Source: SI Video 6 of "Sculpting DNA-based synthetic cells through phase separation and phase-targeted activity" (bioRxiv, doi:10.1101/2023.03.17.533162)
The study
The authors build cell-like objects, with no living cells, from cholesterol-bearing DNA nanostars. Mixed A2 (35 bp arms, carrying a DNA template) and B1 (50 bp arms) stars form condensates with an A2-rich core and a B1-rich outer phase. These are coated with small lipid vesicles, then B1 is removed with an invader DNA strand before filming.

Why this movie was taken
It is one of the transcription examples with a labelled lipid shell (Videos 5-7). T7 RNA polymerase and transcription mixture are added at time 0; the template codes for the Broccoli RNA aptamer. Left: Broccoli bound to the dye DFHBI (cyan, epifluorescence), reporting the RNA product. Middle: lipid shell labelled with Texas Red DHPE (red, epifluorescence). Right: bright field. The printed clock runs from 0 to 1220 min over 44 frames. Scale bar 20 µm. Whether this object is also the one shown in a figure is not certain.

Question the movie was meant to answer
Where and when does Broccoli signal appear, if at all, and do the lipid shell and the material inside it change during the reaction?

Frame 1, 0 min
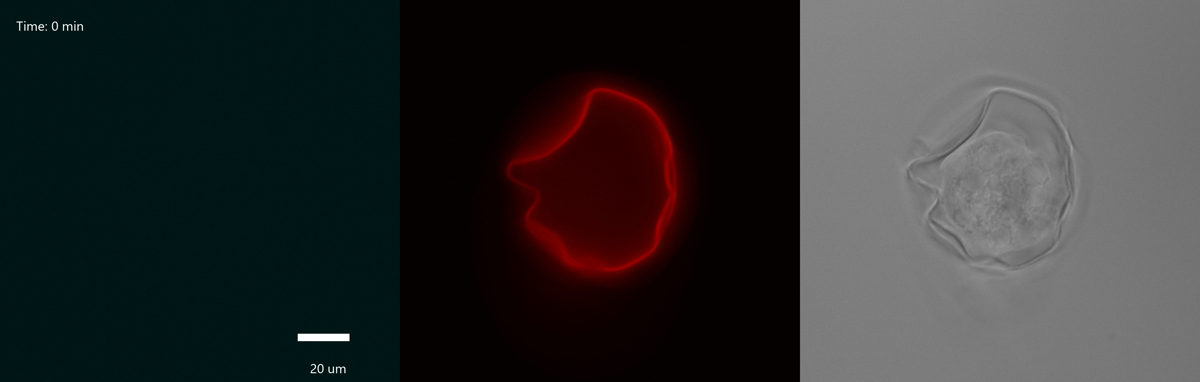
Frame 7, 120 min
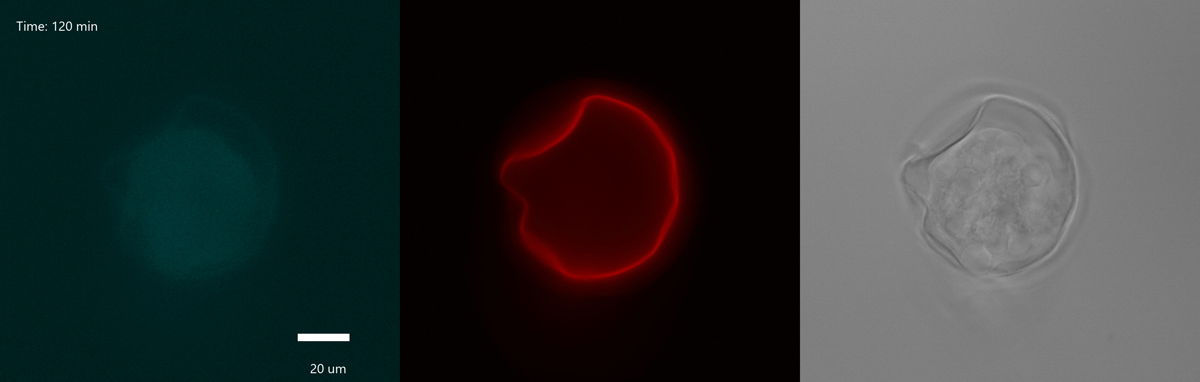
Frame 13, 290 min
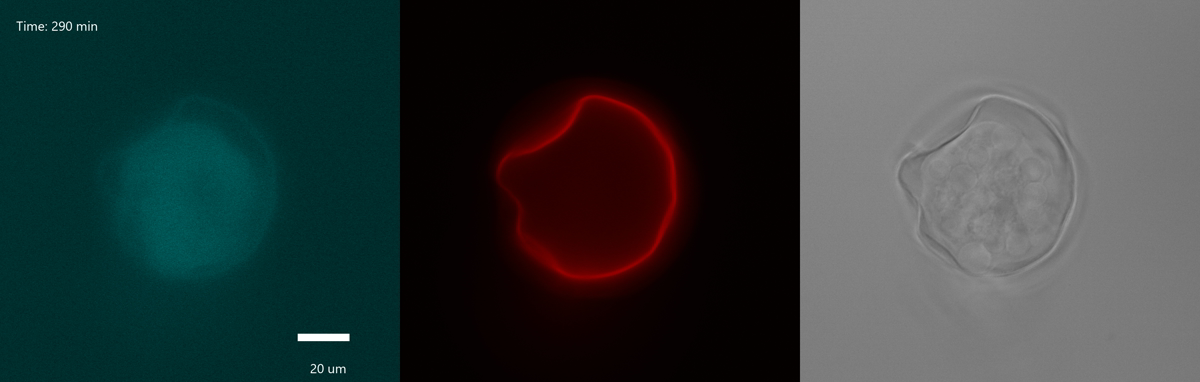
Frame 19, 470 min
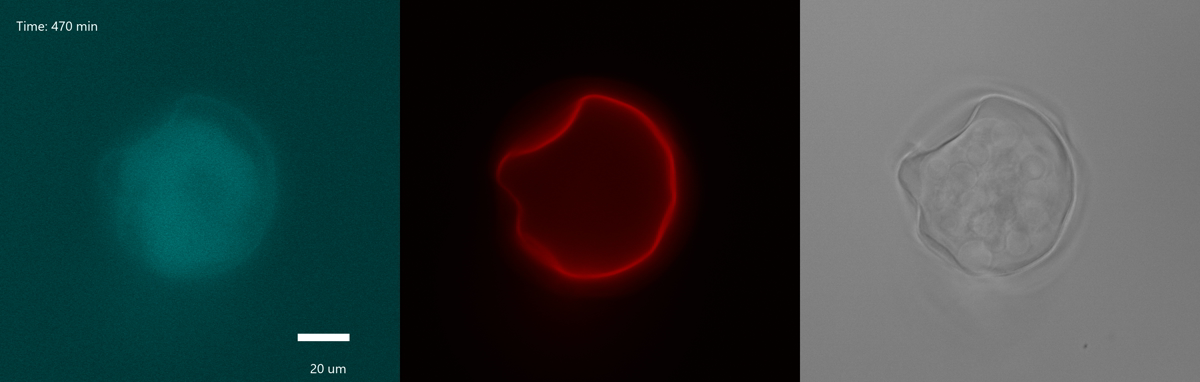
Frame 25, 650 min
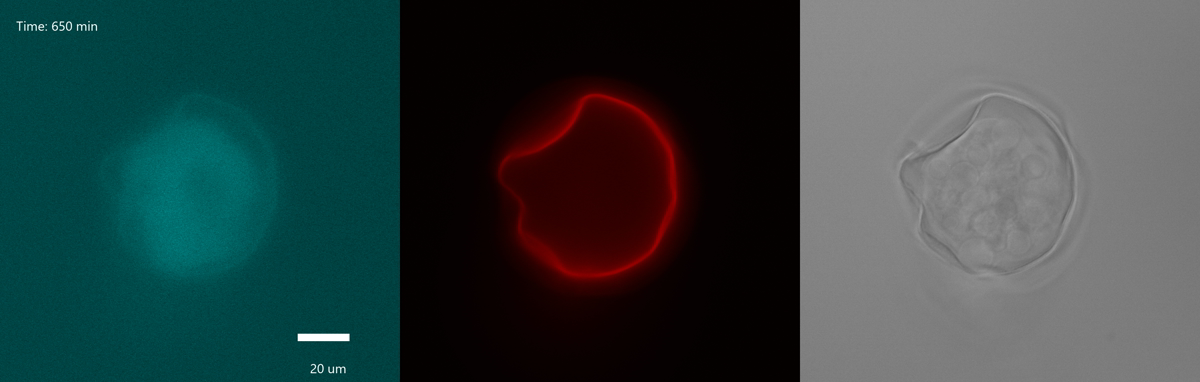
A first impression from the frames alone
The DNA core swells for about 8 h, then contracts to near its starting size while its Broccoli excess stays flat. Seen: the core widens until about 500 min, begins to withdraw between 650 and 830 min, and clearly contracts after about 860 min. The bright-field and Broccoli edges move together while the shell stays sharp. Known: DNA networks held by cholesterol respond to salt and magnesium, and transcription changes free magnesium and phosphate. Inference: RNA content alone does not set core size. A first process hydrates the network (transcription buffer, leftover invader or new RNA) and a slower one compacts it (ionic drift, RNA-DNA bridging or evaporation). The background predicts neither phase.

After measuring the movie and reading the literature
Synthetic-cell DNA core swells, then shrinks
In three of three filmed RNA-making synthetic cells the dense DNA core swelled for hours and then shrank, most strongly in this movie (about a third larger in area at eight hours, then most of the gain lost), while the RNA-reporter glow kept in the core hardly fell or still rose.

No movie lacks polymerase and none of these time-lapses has depth, so neither cause nor true volume can be tested here. What can be tested is whether the core changes size in the image plane, and it does.

In Video 6 I tracked texture inside the dense A2 core, avoiding any choice of edge. Core area rose to 1.34 times its start at 500 min and fell to about 1.08 by 1220 min. Synthetic dilation, a static sequence and backward tracking were recovered to about 1%. The bright-field edge and Broccoli contour agree in direction. Over the contraction the lipid shell loses only 4% of its area and stays equally sharp, so the core withdraws from a nearly fixed shell.

The direction repeats in three of three transcription movies, but unevenly. Video 7 peaks at about 1.3 and loses 10% of peak area. Video 5 gains only 6-7% and loses 4%, and its sudden late edge retreat shows no interior contraction when tracked across the refocus.

The Broccoli half of the title needs narrowing. Excess rises during swelling and is flat only afterwards. From size peak to last tracked frame it changes by -7%, +17% and +59% in Videos 6, 7 and 5. Loss of Broccoli therefore does not by itself account for core contraction, which supports the first reader's inference that RNA content alone does not set size. The dye sees only folded, bound aptamer, and excess multiplied by area falls 25% in Video 6, so the point is not final.

Cause stays open. In Video 6 swelling parallels Broccoli loading, but in the other two it runs ahead. I put transcription-linked uptake followed by de-swelling in a changing solution at 40%, and a salt or evaporation effect at 30%. Bright-field contrast never recovers, so the late core is not simply the early one restored.

The paper already reports the outer outline growing to about 8 h and then shrinking slightly, blaming RNA pressure in the loose mesh. It does not measure the core, and its masks avoid it; Fig. S11 nonetheless shows one core narrowing between 5 and 17 h while the outline widens. That figure is independent support, read by eye. Among papers opened, enzyme-driven droplets and strand-driven gels are the nearest relatives. What remains new is modest: the dense core contracts while its Broccoli excess largely persists. A no-polymerase z-stack series would decide the cause.

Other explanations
1. Ionic or handling effect independent of transcription (salt dilution on adding the mix, then evaporation). Not excluded; the early lead of swelling over Broccoli in 2 of 3 movies favours it, the hours-long rise is against it. 30%.
2. Transcript osmotic pressure alone, lost by RNA leakage (the authors' mechanism, given for the cytoplasm mesh). Against it for the core: from size peak to last tracked frame, core excess changes by -7% (Video 6), +17% (Video 7), +59% (Video 5) while 3 of 3 cores contract (the earlier measure gave -6, +22, +69%). For it: excess times area does fall 25% in Video 6. Retained Broccoli may be bound and osmotically inactive, and the outline-to-mesh mechanism is not tested here. 17%.
3. Loss of A2 material. Non-recovering bright-field contrast allows it; affine convergence of interior markers argues against surface erosion alone. 6%.
4. Shape change at constant volume (flattening, then rounding). No z-stack, not excluded. Shell squeezing is disfavoured in Video 6: shell -4%, core -19%. 6%.
5. Focus, drift or threshold artefact. Rejected for Video 6; partly present in Video 5. 1%.

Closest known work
Nearest: the source preprint 10.1101/2023.03.17.533162, which has no PMC id here (opened). Same: whole-construct swelling to about 8 h, then slight shrinkage. Left as new: the core itself does it, by more than the shell in Video 6, and its Broccoli excess does not fall in step.
PMC10275875 (opened, passages): nanostar droplets shrink under restriction enzymes while vacuoles swell from trapped fragments; names transcription as a possible analogue. Differs: liquid, degradative.
PMC7912653 (opened, passages): DNA gel beads reversibly swollen and shrunk by added strands. Differs: no running reaction.
PMC12423304 (opened, passages): transcription in a DNA protonucleus, salinity-dependent RNA-DNA co-condensation, contraction of a spongy co-condensate. Differs: RNA designed to condense.
PMC11567899, PMC10907372 (search results only, not opened). The later journal version of the source was not found and not read.

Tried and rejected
Broccoli half-maximum area as main measure: unstable early, biased by out-of-focus light. Shared background level at the size peak: not robust (26-44 grey levels). Close swelling-Broccoli parallel as a general rule: holds in 1 of 3 movies. Video 5's sudden edge retreat as contraction: no interior strain across it. Focus and tracker drift in Video 6: rejected. Shell compression: shell -4% against core -19%. Video 2 as control: 10 min, no template. Magnesium-pyrophosphate search: no direct match.

